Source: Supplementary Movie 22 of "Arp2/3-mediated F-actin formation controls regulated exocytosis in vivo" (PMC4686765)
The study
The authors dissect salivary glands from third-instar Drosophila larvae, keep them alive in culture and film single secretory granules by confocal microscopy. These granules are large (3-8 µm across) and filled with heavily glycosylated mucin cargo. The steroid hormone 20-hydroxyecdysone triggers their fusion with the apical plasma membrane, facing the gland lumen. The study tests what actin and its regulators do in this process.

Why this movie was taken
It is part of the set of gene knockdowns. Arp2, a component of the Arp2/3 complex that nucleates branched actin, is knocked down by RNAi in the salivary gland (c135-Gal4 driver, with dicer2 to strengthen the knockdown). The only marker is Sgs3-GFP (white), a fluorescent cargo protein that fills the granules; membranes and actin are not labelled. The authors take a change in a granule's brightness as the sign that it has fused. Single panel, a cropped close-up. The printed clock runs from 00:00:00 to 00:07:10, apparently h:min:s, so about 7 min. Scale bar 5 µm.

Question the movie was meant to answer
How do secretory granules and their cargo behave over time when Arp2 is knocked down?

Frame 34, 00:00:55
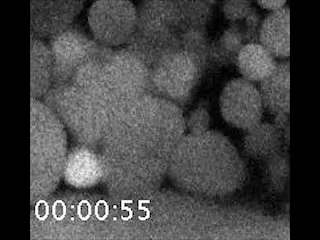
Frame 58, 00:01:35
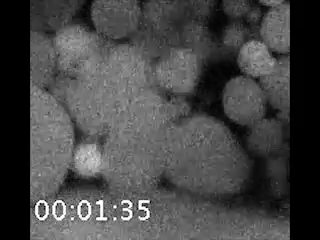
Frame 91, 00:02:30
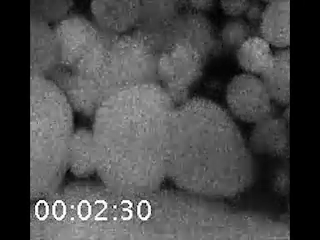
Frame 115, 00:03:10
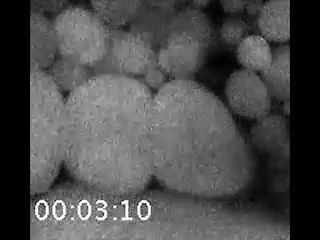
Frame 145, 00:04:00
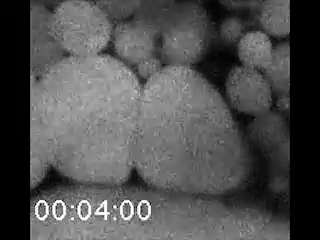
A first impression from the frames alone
A fused granule keeps growing for seven minutes and ends brighter than the neighbours that could have fed it. Seen: after its initial brightening and fade, the granule grows throughout and then brightens again. At the end its near side is brighter than the central compartment and appears brighter than the lumen. Known: early post-fusion swelling is normal, and swelling alone dilutes cargo. Inference: passive backflow from the lumen would not readily make the granule brighter than the lumen, so repeated compound fusion of dense granules out of plane is more likely. Concentration, slow pH change or greater thickness in the optical section are alternatives. Without branched actin the granule may act as a sink for other granules instead of an exit route.

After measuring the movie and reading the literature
Stuck granule keeps growing and gains cargo signal
In one fly salivary gland with Arp2 knocked down, one fused granule grew from about 10 to 24 µm wide and gained cargo signal in the imaged plane, with one sudden 5-second step that may be a merger with another granule, but it was not clearly brighter than the neighbours that could have fed it.

What cannot be settled comes first. The movie is a single plane with one cargo marker. There is no z-stack, membrane label or lumen tracer, so neither compound fusion nor backflow can be proved. The available test, looking for an in-plane donor that empties at the step, was negative.

A normal granule swells slightly, then actomyosin empties it. This one, in an Arp2-knockdown gland, does not empty. It grows from about 10 to 24 µm equivalent diameter in seven minutes. The paper shows this granule in Fig. 5b and attributes enlargement to hydration of mucin.

In this 1 granule, brightness jumps at fusion, fades to about 80 grey levels and recovers to about 124 while area rises a further fourfold. Part of that mean reflects spread into a brighter region, but fixed pixels also rise by about 15%, so signal in the plane increases several-fold. Dilution alone would do the opposite.

One strong step occurs between 00:02:55 and 00:03:00: the whole granule brightens in one acquisition and its apex moves out, while two of two unfused granules and the lumen do not rise. I think compound fusion slightly more likely than not. Against it, the touching central compartment also brightens over the following acquisitions, and only one such event was found. 'Repeated' fusion is not shown. If right, it would be one exception to the authors' statement that compound fusion was not seen in these knockdowns.

The headline, brighter than possible feeders, is not supported overall. At the shared border the granule is dimmer at 7 of 7 times; in swept pixels it is dimmer in 4 of 6 comparisons but slightly brighter in the two latest. Against the lumen its mean is lower and its near end is dimmer in 5 of 5 columns, yet its far end is brighter in 3 of 5. Position in the image probably explains much of this, without a flat-field test.

Backflow is open. The lumen section shrinks in the full frame as compartments swell, but cells bulge into that plane. The other knockdown granules, Arp3 and WASp, end at lumen brightness (0.99 and 1.01), and neither shows sustained re-brightening. So growth recurs in 2 of 2, the late brightening in 0 of 2.

Conclusion: growth is real and published; gain of in-plane signal is seen in one granule; one fusion-like step is plausible; its cause is untested.

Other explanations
1. Lumen backflow, possible contributor, about 0.35, untested. For: rough lumen section falls 10,932 to 6,738 px over the approximate window; Arp3 and WASp compartments end at lumen brightness. Against: no single-step rise predicted; cells bulge into the plane, so area loss is not volume loss. The brightness argument against backflow is weak but not gone: the lumen reaching 185-195 lies roughly 25 µm inside, while lumen near the apical edge is dimmer than the granule peak of about 158.
2. Hydration alone (authors' account), about 0.1 as the whole cause. For: mucin swells; early fade fits dilution. Against: area and brightness later rise together.
3. pH recovery of GFP, about 0.1 for the late rise. For: first jump fits neutralisation. Against: minutes late and stepped.
4. Focus or section-thickness change, about 0.25 for the step. For: granule deforms; central compartment brightens soon after; no z data. Against: two unfused granules and the lumen ROI do not rise.
5. Exchange with the central compartment, about 0.1. For: touching, brighter. Against: it does not dim lastingly and the border persists.

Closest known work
PMC4686765 (source, opened; nearest): same granule, same growth; compound fusion with latrunculin/cytochalasin, denied for Arp2. Left as new: net gain of in-plane signal and one fusion-like step in one Arp2 granule.
PMC10501449 (opened, passages): Arp2/3 inhibition or Arp3 knockdown gives stalling, kiss-and-run and full collapse; normal swelling 27% in area. No minutes-long growth with signal gain in the passages read.
PMC10038153 (opened, passages): Swip-1 and order of actin/Arp3 arrival; returned passages do not cover this.
PMC11588341: only the search abstract seen, not opened.

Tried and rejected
Crop-to-full-frame matching was unstable early, and its best scale sat at the edge of the range searched; late frames give the left-hand cell near 13 min, agreeing with Supplementary Fig. 6a, so full-frame distances and window are approximate. The top-third curve was rejected as proof of concentration because the ROI moves. Lumen area after 16 min was dropped because segmentation breaks up. A bright small granule dims at 00:02:15-00:02:25 beside the central compartment: possibly another fusion, partner not established, not counted.

